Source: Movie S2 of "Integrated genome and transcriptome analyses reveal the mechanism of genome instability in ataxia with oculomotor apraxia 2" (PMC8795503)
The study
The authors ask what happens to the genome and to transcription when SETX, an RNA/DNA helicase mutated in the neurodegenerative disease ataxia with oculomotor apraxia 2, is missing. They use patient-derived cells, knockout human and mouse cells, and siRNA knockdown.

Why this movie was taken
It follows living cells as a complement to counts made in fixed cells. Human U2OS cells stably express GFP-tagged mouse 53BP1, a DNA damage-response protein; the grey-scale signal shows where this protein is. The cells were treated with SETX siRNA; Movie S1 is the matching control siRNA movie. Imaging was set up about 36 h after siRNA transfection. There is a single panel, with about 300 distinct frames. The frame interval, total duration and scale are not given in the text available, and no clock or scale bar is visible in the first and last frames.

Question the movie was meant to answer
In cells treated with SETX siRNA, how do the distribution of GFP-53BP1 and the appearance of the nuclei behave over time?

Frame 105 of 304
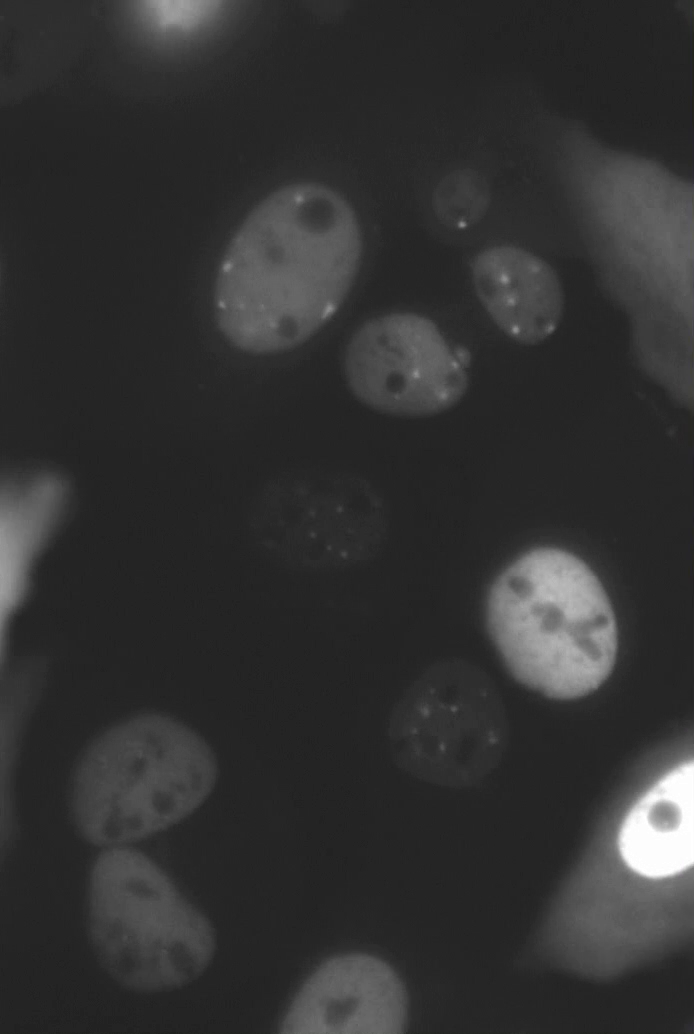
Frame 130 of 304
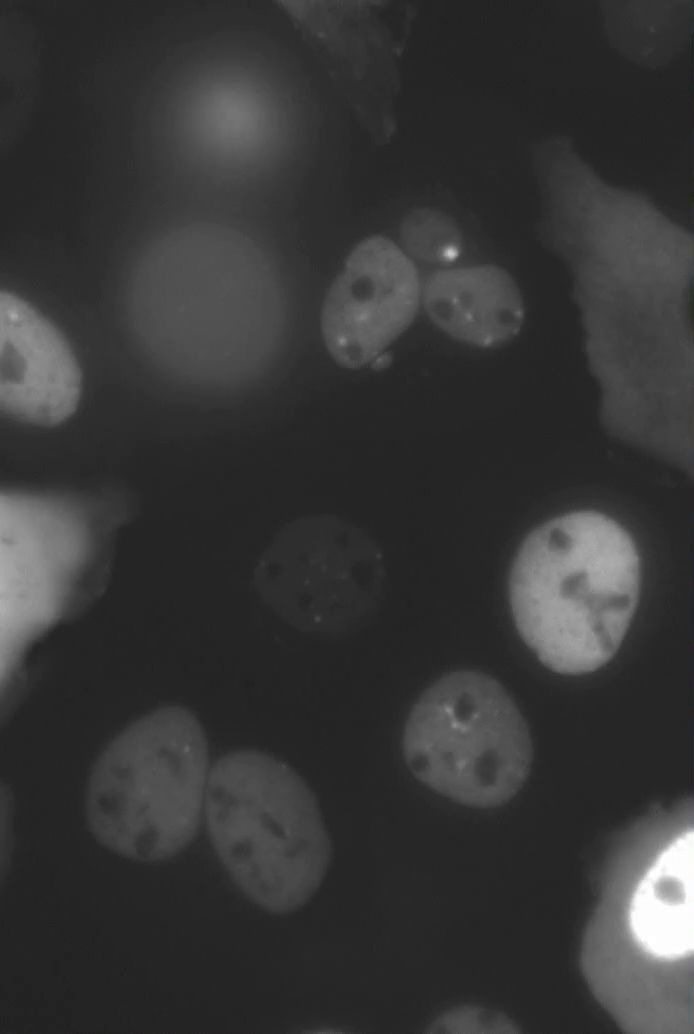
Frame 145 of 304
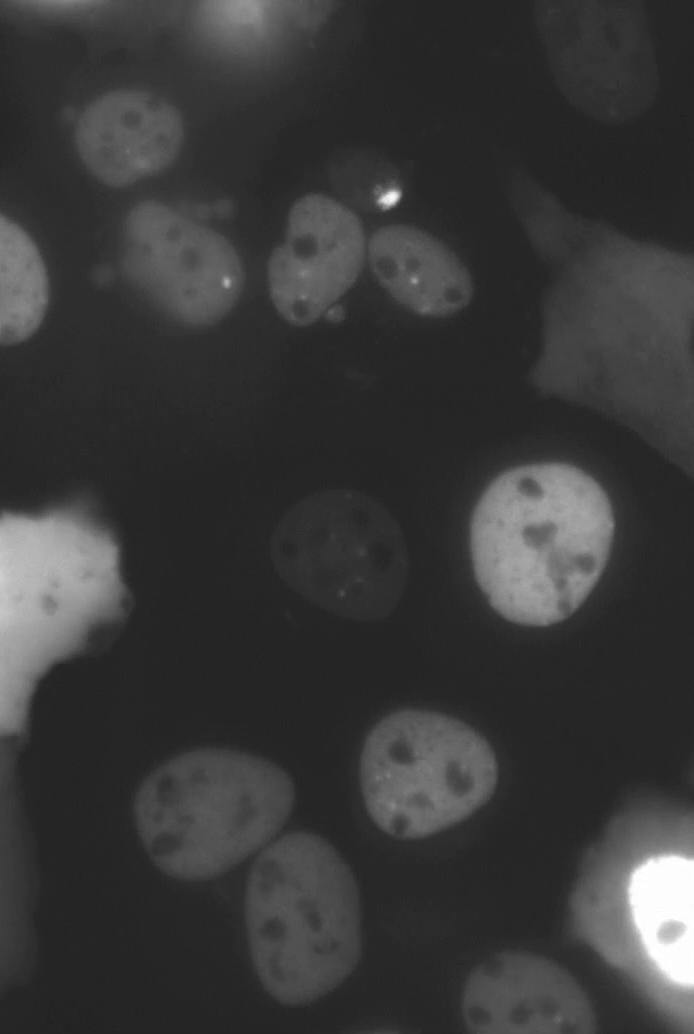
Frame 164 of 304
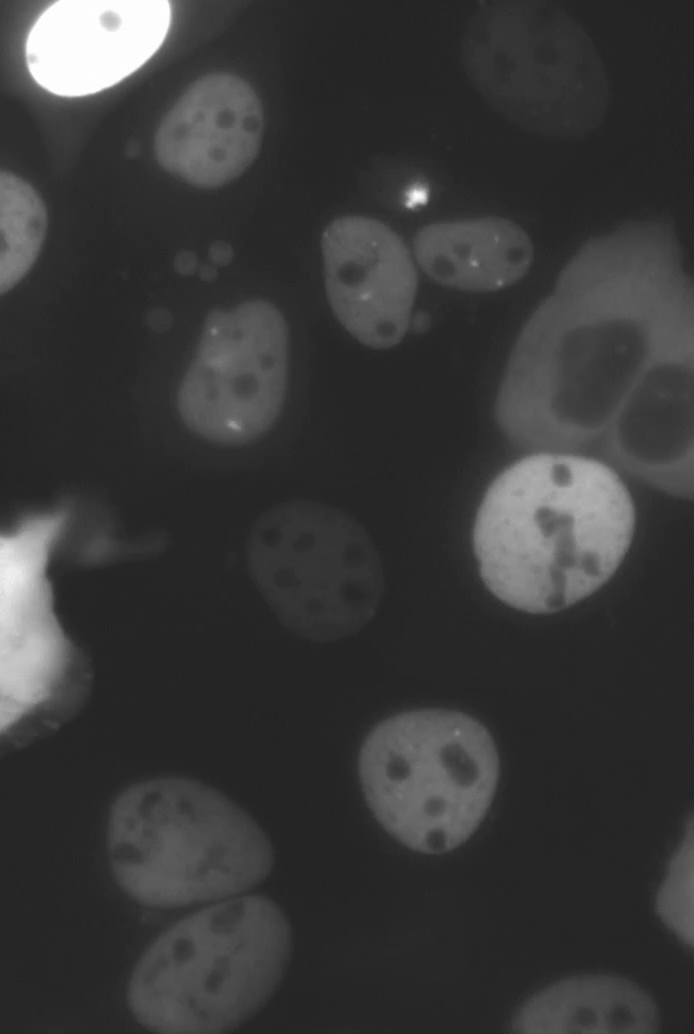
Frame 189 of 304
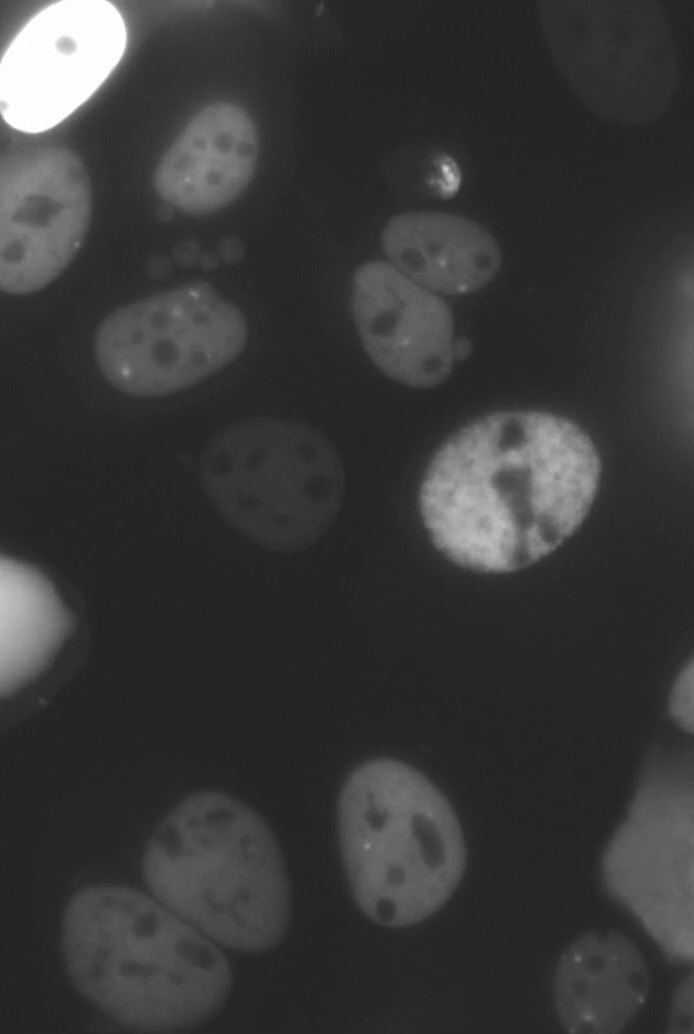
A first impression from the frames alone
One 53BP1 focus in a tiny nucleus grows into a very bright cluster while the diffuse pool disappears, then breaks up. Frames: the tiny nucleus first excludes the reporter, then fills weakly from about frame 92 with one rim focus. The focus is small at 105, much brighter at 122-139, and by 156-164 is a lumpy cluster in an almost empty nucleus. It becomes a grainy crescent at 182-217 and haze by 232-249. The two siblings from the same mitosis keep ordinary foci. Established: micronuclei usually recruit 53BP1 poorly because upstream ubiquitin signalling and import are defective, so strong accumulation in a late-importing small nucleus is unexpected. Inference: enough 53BP1 and RNF168 may enter before the envelope fails, so that massively broken DNA traps the whole pool. Late S-phase entry with fork collapse, or aggregation of the reporter in a leaky nucleus, would look similar.

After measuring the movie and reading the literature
Damage-protein cluster empties one small newborn nucleus
In one cell, after an abnormal division, a small and late-filling nucleus gathered most of its visible DNA-damage protein 53BP1 into a single growing cluster at its edge and later broke into fragments; one control cell made a similarly bright cluster but shrank it and survived.

This rests on one nucleus. No marker for DNA, damage or envelope rupture was imaged, so cause cannot be tested here.

A cell in the SETX-siRNA movie stays round for about 30 frames, then divides into unequal lobes. One daughter, a faint sheet, holds a nucleus about half or less the area of its siblings. GFP-53BP1 at first stays outside it and enters only at frames 91-94, about 30 frames after division.

The first reader dated the focus to frame 92. It is older: a spot sits at the nuclear edge from 78-82, before the nucleus fills. At 105 it matches ordinary sibling foci. It then grows more than thirty-fold to a peak near 180, while the diffuse nuclear level rises and then falls by about two-thirds or more. Transfer into the cluster is the simplest reading, but the balance is rough: the wide late outlines collect glow and do not themselves show the loss. No cytoplasmic rise accompanies the fall, although slight leakage could be missed. Saturation is small, and siblings remain sharp. The cluster becomes a grainy crescent. At 227-229 the nucleus condenses and turns into blebs, which looks like cell death and not slow break-up.

The control narrows the meaning. One lobed nucleus there builds an edge cluster from about 3,000 to 46,000 units over frames 200-210, then shrinks it to small foci by 275. Its diffuse level drops only about a tenth and the cell survives. So such clusters occur without SETX siRNA (one per movie). The difference in depletion fits the small nucleus having little 53BP1, but compares one cell with one. By eye, about four to five micronuclei of another cell, and one beside a sibling, formed no bright cluster.

The paper mentions these movies in one sentence and counts 53BP1 bodies and micronuclei in fixed cells. Fig. 7 shows bridges and lagging chromosomes after SETX depletion, but no live 53BP1. The nearest paper opened describes 'MN bodies', damaged chromosomes that enter one daughter nucleus and keep a large 53BP1 territory for many hours. Delayed 53BP1 foci after faulty mitosis are also known. Inherited damage of this kind is my best explanation, about 55%; new interphase damage is the main rival, about 25%.

What is left as new is narrow: in one nucleus, an edge site marked before bulk import later held most of the visible 53BP1. A test would follow small, late-filling daughters with H2B and NLS reporters under control and SETX siRNA.

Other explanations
1. New damage arising in interphase (envelope failure, fork collapse, nuclease entry): about 25%. For: late filling suggests a poor envelope; 60-frame growth; spread to a crescent. Against: site marked from 78-82; no cytoplasmic rise when nuclear signal falls, though small leakage could be missed. S phase untested.
2. A separate small body on the nucleus (attached micronucleus, herniation): about 10%. For: focus sits at or just outside the edge, bulges at 135-140. Against: later lies within one outline with the ghost nucleus; the free micronuclei seen make no such cluster. Depth untested.
3. Reporter aggregate without damaged DNA: about 7%. For: compact, very bright, free signal falls. Against: begins as an ordinary-sized focus, becomes grainy. FRAP or DNA marker needed.
4. Pre-apoptotic change as the whole cause: about 3%. For: fragments at 227-229. Against: growth starts over 100 frames earlier.
5. Focus, saturation or display artefact: under 1%.
SETX-specific cause: not supported. 1 cluster in each movie, rates not testable at this count, and the treatment label is inferred from the file number.

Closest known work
Nearest, opened: PMC10322708. Damaged micronuclear or bridge chromosomes enter one daughter nucleus as large gamma-H2AX/MDC1/53BP1 'MN bodies' lasting over 21 h. Same: large persistent 53BP1 territory after mitosis. Left as new: edge marking before bulk import, and strong dimming of the free pool in an undersized nucleus, in 1 case and without proof of origin.
PMC8035210, opened: live 53BP1-GFP after faulty mitosis, delayed foci, uneven protein levels among compartments. Differs: many persistent foci in multinucleated, arrested cells.
PMC11335261, opened: SETX loss gives cGAS-positive micronuclei with defective membranes; no 53BP1 cluster in passages read.
PMC13672370, opened: deformed nuclei after mitotic slippage; no 53BP1 cluster in passages read.
PMC10307639, abstract only: pulverised micronuclear fragments cluster and go to one daughter.

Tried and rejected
Segmentation in a check merged objects; a check crashed; a check gave no output: not used. A check replaces them; its nuclear outline after about 150 is too wide. Automated micronucleus detection in a check missed most of the faint micronuclei visible in its own picture, so the micronucleus count is by eye only and no rate is given. 'Focus from 92' rejected (present from 78-82). 'Breaks up slowly' rejected (about 3 frames). 'Pool disappears' narrowed to strong dimming. Bright-body scan recovered the known event (106-190) and found the control cluster (205-274), so absence in the control is rejected. The first draft's claim that pool gain and loss agree is weakened, since the integrated nuclear values do not show the loss.

